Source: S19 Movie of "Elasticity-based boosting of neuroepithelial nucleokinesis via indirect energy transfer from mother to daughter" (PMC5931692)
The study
The authors use live imaging, mechanical and laser experiments and simulations in the embryonic mouse cerebral wall to ask how nuclei of densely packed progenitor cells move between the apical and basal surfaces, and what role the tissue near the apical surface plays.

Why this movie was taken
It documents the laser treatment itself. A cultured E13 mouse cerebral wall, stained with the membrane dye FM4-64, is seen en face in a horizontal optical section 5 µm from the apical surface. Contrast appears inverted (dark = dye signal). Large pale profiles are cell bodies; the fine meshwork between them is mostly thin apical processes. A 365-nm laser was applied simultaneously at 15 points in a circle (magenta dots, per the caption) around a pair of newborn daughter cells; yellow and cyan overlays in the first frame probably mark that pair. Single panel; images every 5 s, printed clock 0 to 145 s. Some movie frames are repeats. Scale bar 10 µm.

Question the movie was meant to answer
What happens, if anything, to the tissue and cells in and around the laser-targeted circle, where and how soon?

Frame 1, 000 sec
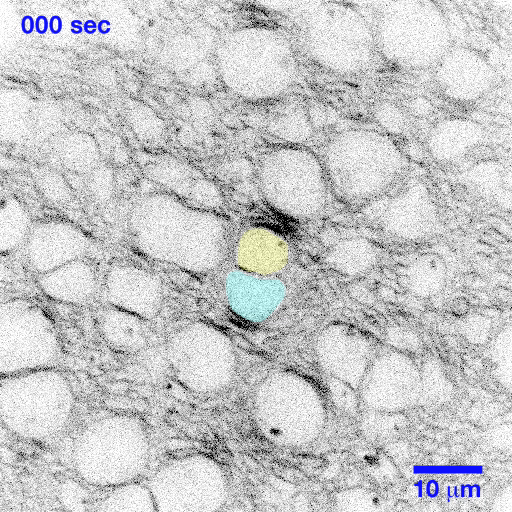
The apical zone of the E13 cerebral wall is a crowded epithelium in which neural progenitors, each anchored by a thin apical process, share space with cell bodies that have come to the surface to divide. In this tissue, nuclei are known to move basally after G1 begins and to return apically for mitosis, and daughters are born at the apical surface before leaving it. While nuclei sit deeper, only their slender processes cross this level, so a rounded soma must push them aside. The packed processes could in turn squeeze the newborn cells, if they are elastic and under load. Laser damage in a ring around a daughter pair is a way to disrupt that surrounding tissue and test its mechanical role.

No damage is evident yet. Large somata about 10 µm across, some probably mitotic, lie in a continuous FM4-64-stained meshwork without gaps. The overlaid daughters, each roughly 7–8 µm wide, abut along a narrow interface, and the lower one is flattened or indented there. Membrane is densest against their two outer ends, which suggests processes bundled and compressed between the pair and neighbouring somata, although static density alone cannot measure force. This intact arrangement is the baseline for judging any displacement, shape change or membrane loss.

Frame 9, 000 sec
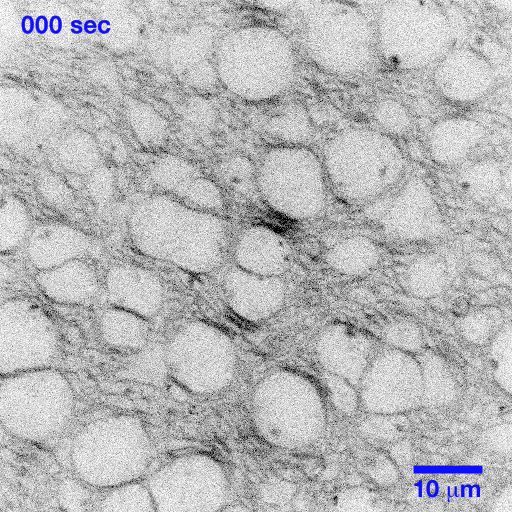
The tissue is still in its resting state. With the overlays gone, the two daughters keep their places and sizes, and FM4-64 outlines a single curved boundary between them. The upper cell bulges into the lower one, which confirms the indentation noted earlier. That curvature could come from unequal cortical tension or internal pressure, or from surrounding cells pushing unevenly; the shape alone cannot distinguish these.

The dense membrane bundles against the pair's outer ends persist, and neighbouring somata and the process meshwork stay continuous, with no gap or loss of membrane that would indicate laser damage. The only small changes are dark puncta inside or at the edges of several somata, which appear, fade or shift. They are probably endocytic vesicles carrying internalised dye through the optical section, so ordinary membrane traffic rather than injury. Both frames read 000 s, so no rate can be given, but the pair and its surroundings are a stable baseline.

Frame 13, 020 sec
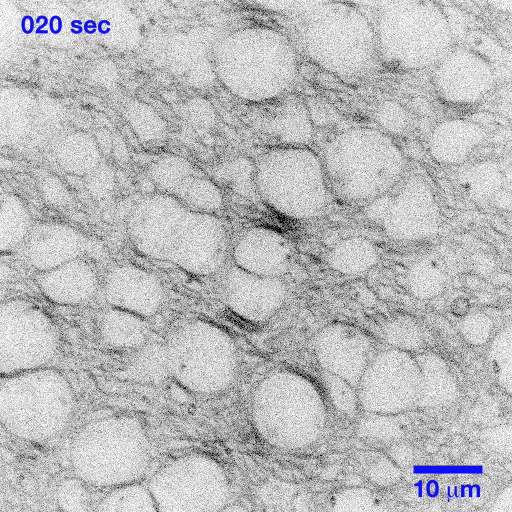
The tissue is still in its untreated, resting state, and each cell is holding its shape. The elongated neighbouring soma beside the daughter pair, about 14 µm long, has a shallow waist from the first images: it measures about 7.9 µm across the middle against 8.6 µm across each half at 0 s, and about 7.5 µm by 20 s. A change of a few tenths of a micrometre is near the limit of what this dye resolves, so the waist is best read as a standing shape. An early cleavage furrow would give it, but so would the small round soma pressing into that flank, or two closely apposed cells; FM4-64 does not show chromosomes or myosin.

A small profile near the upper daughter does broaden, perhaps as a wider part of that cell enters this level.

The daughters keep their shared boundary and positions, and the membrane bundles at their outer ends stay dense and in place. The surrounding process meshwork shows no gap, recoil or swelling, so no laser response is visible yet. Small shape changes of this kind are the baseline against which later ones must be judged.

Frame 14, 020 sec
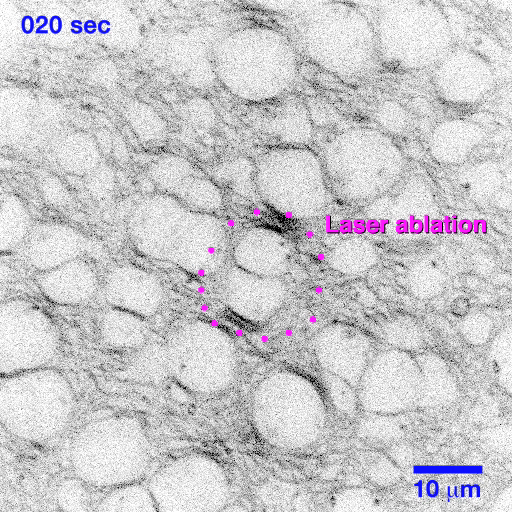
The tissue has not visibly responded: this frame repeats the 20 s state and marks where the laser acts. The daughters keep their curved shared boundary, and the dense membrane bundles at their outer ends and the surrounding meshwork remain intact.

The 15 targets form a ring about 18 µm across, on average just under 4 µm apart, leaving the pair inside untargeted. Most fall on the meshwork of apical processes, including the edges of both dense bundles. A few touch neighbouring somata, and one lies within the near end of the waisted progenitor, so any later change in that cell could be injury rather than cytokinesis.

Focused 365-nm light probably damages membranes and cytoskeleton locally. If the processes carry load, damaging them should let the tissue or daughters shift or change shape within seconds; simple injury would more likely begin as swelling or membrane loss at the targets. Neither is visible yet.

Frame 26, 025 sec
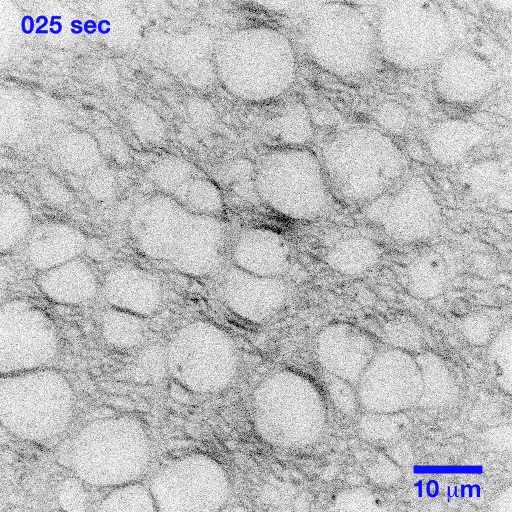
The laser injury is already starting, within 5 s of the last untreated image. FM4-64 signal drops in the process meshwork at and inside the targeted circle, including both dense bundles, by several times more than in any earlier interval. Tissue more than about 15 µm from the centre loses only the little that it loses at every step through bleaching. The loss is therefore local rather than a change of focus or exposure: the light has probably bleached dye where it acted, and torn or displaced processes may add to it.

In a few places the signal rises instead: as small membrane clumps between the lower daughter and the waisted progenitor, at the corner where that progenitor meets the upper daughter and a small round neighbour, and along that neighbour's edge. These are probably the first torn processes or disrupted membranes.

The tissue does not tear. The daughters keep their size, their curved shared boundary and their places, and neighbouring somata move by no more than about 0.25 µm, so no abrupt release of stored pressure shows in this plane. The waisted progenitor keeps its length and shallow waist, with no bleb, collapse or internal staining where it was targeted. If injury causes swelling, it probably needs longer than these 5 s to develop.

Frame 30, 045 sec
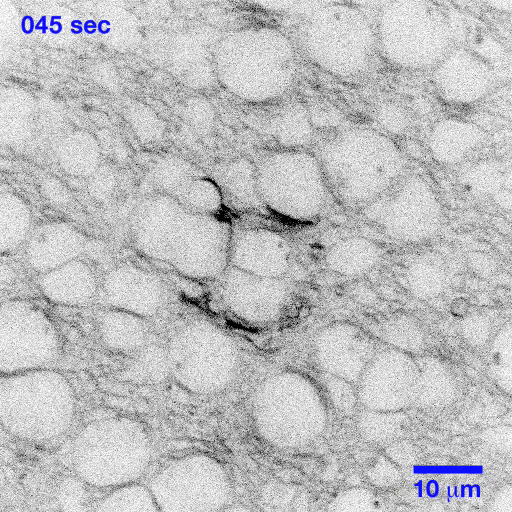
The tissue is now responding clearly to the laser. By 30 s FM4-64 signal has risen in patches around the targeted ring, and it keeps building to 45 s at the small neighbouring cell's edge, at the corner beside the waisted progenitor and along the outer sides of both process bundles. Small vesicle-like membranes also gather beside the lower daughter. Dye probably enters torn processes and stains their internal membranes, as related FM dyes do in laser-wounded cultured cells [PMC4942495]; collapse of processes into dense remnants could add to it. Distant meshwork does not brighten, so this is local injury and supports the clumps at 25 s as early damage.

The cells shift slightly as the processes fail. The process-filled gap between the waisted progenitor and the upper daughter narrows from about 2.5 to just over 1 µm, mostly between 30 and 35 s, as swelling cells or yielding processes would allow. In the same step the lower daughter moves about 0.4 µm and its outline appears to widen from about 8.5 to 10 µm, while the upper daughter keeps its size. Relief of squeezing by the damaged processes, swelling or a small vertical shift could each do this, and dye moving to the outer side of the bundle may exaggerate it. Neighbouring somata hardly move, so there is no large recoil.

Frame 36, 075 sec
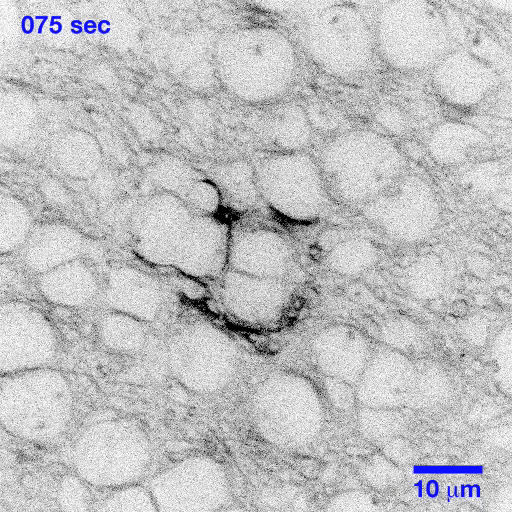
The injured processes keep taking up dye, and the damage signal is spreading along them instead of opening a gap. FM4-64 strengthens steadily along the border between the waisted progenitor and the daughters. From about 50 s it also strengthens along that progenitor's far flank, beyond the ring. Dye probably travels within torn processes lying against these cells. The progenitor and daughters stay pale inside, where a breached soma would probably show stained internal membranes, so their membranes seem largely intact.

Beside the daughters, one damaged profile opens from a dark clump into a ring about 2 µm wide, probably a swollen process or vesicle. By 75 s a small pale centre also shows inside the dense remnant at the corner between the upper daughter, the progenitor and its small neighbour. The cluster beside the lower daughter darkens and compacts, joining the outer bundle in an arc around that cell, which suggests processes collapsing into remnants.

The progenitor's far half appears to widen by about 1 µm while its waist does not narrow, so its flank looks more notched without any sign that a furrow is cutting in. The lower daughter keeps its wider outline, and the end of the shared boundary nearest the progenitor shifts about half a micrometre toward it. Otherwise the daughters barely move, so damage has not produced an obvious escape or recoil within 50 s of first detection.

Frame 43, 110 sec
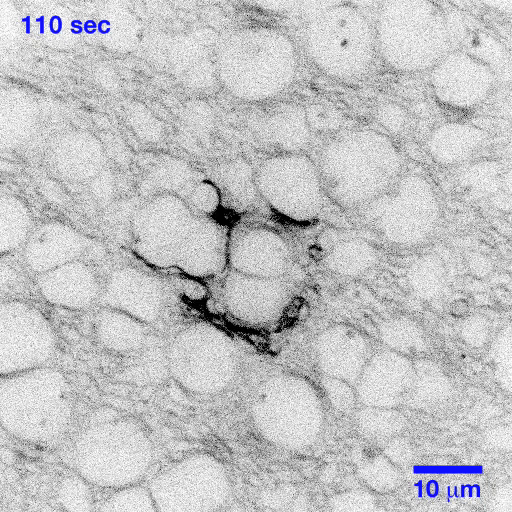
The injury is now consolidating more than expanding. FM4-64 still builds up gradually in the damaged processes, most clearly in the arc around the lower daughter, which becomes thicker and more continuous, but it recruits little new territory. The darkest patches are near the display's limit, so slower dye uptake there cannot be judged. The meshwork a few micrometres outside stays faint, as would be expected if dye enters particular torn processes and spreads along them rather than leaking from cell to cell.

Beside the lower daughter, a small pale profile between the arc and the waisted progenitor becomes rounder and more sharply outlined, probably a swelling process. The nearby vesicular cluster packs into darker compartments, fitting membrane fragmentation or collapse.

The daughters remain pale, and their shared boundary stays thin and weakly stained, so the enclosed pair appears spared. They barely move within this plane. The progenitor's waist persists without clearly deepening, so cytokinesis remains unproven.

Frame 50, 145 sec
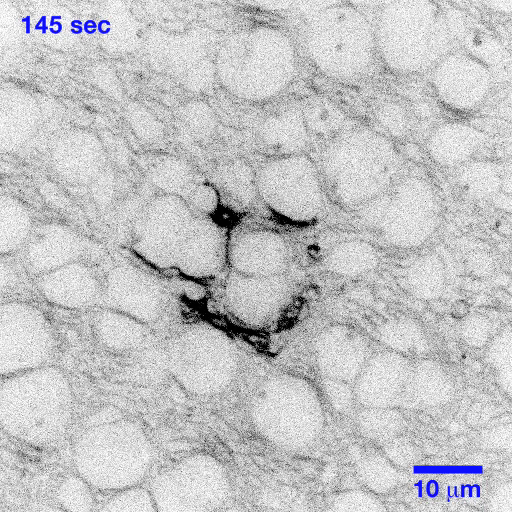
The injured processes have settled into a nearly stable, local lesion, with slow remodelling inside it. The dense remnant at the corner between the upper daughter, the waisted progenitor and its small neighbour keeps its pale centre, which becomes clearer from about 115 s; a process or vesicle is probably swelling within stained membrane. The vesicular cluster and the small ring beside the daughters darken slightly, and strands above the upper daughter pick up a little FM4-64, so dye still enters damaged membranes slowly. The small profile near the progenitor does not keep swelling.

The lesion is uneven: only about a third of the targeted points, at that corner and under the lower daughter, end up heavily stained, while those on the side away from the progenitor stay close to the level of ordinary meshwork. The daughters stay pale and within about a micrometre of their places, and the progenitor's waist does not deepen, so nothing here supports cytokinesis. Meshwork a few micrometres away looks normal.

The treatment therefore damaged mainly processes around the pair, beginning within about 5 s and unmistakably by 10 s, and apparently spared the pair. Two minutes in one plane shows no rapid recoil, but cannot exclude slower or vertical effects on nuclear movement.

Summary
In the E13 cerebral wall, progenitor somata and newborn daughters share the apical zone with thin apical processes of cells whose bodies lie deeper. From 0 to 20 s this packed tissue was stable: the daughters met at a curved boundary, dense FM4-64-stained bundles capped their outer ends, and a neighbouring progenitor had a shallow waist throughout. The laser targets, marked at 20 s, fell mainly on the processes around the pair. At 25 s dye signal dropped locally in and around the circle while small membrane clumps appeared, and by 30–45 s dye was accumulating at the ring, probably because torn processes let it reach internal membranes. Between 30 and 35 s the gap between the progenitor and the upper daughter closed from about 2.5 to just over 1 µm, and the lower daughter's outline appeared to widen by about 1 µm. Through 75 s the signal strengthened along the progenitor's borders and in an arc around the lower daughter, while vesicle-like profiles formed. From 110 to 145 s the lesion consolidated and spread little. The daughters stayed pale inside and within about a micrometre of their places, and the progenitor's waist did not deepen. No hole opened.

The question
The movie answers this partly. It clearly shows a rapid, local response: the first changes come within 5 s, are convincing by 10 s, and become a dense, vesiculated lesion in the processes around the pair by 75 s. The daughters appear spared and most meshwork a few micrometres away looks normal, although staining reaches one progenitor's flank beyond the ring. In the paper's movie of a single mitotic cell hit at its centre, that soma shrinks and fills with stained membrane within about 20 s as its surroundings close in; neither daughter does this here, and neighbouring somata move by less than about 0.25 µm at first. Dye accumulation indicates membrane disruption, but does not prove that every target was severed or that the tissue softened. This movie cannot show depth, slower nuclear movement, or what the dye alone would do without the laser. The paper's longer movie follows this same pair: both daughters remain at this level for 80 min, whereas the control pair has largely left it by about 45 min.

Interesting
First, evenly spaced targets gave an uneven lesion: about a third of them became heavily stained, at one cell corner and under the lower daughter, and those on the side away from the waisted progenitor hardly changed. Process density or membrane vulnerability may differ, or the focus may have varied. The unevenness is clear, its cause is not. Mosaic membrane labelling with single-point ablations at matched power would test this.

Second, the lower daughter's outline appeared to widen just as the processes beside it failed, while the upper one kept its size. Relief from squeezing would fit an elastic, loaded subapical zone, but swelling, a vertical shift or relocation of dye to the outer side of the bundle could mimic it. I am only moderately confident that the cell itself widened. Cytoplasmic GFP in the daughters with fast z-stacks would show whether its volume or only its shape changed.

Third, membranes formed rings and pale-centred profiles, one of them inside a dense remnant by 75 s and clearer later. This could be swelling, fragmentation or calcium-triggered repair. The shapes are convincing but the mechanism is a guess. Calcium imaging, low-calcium medium and repair-protein reporters such as annexins or ESCRT-III would help.

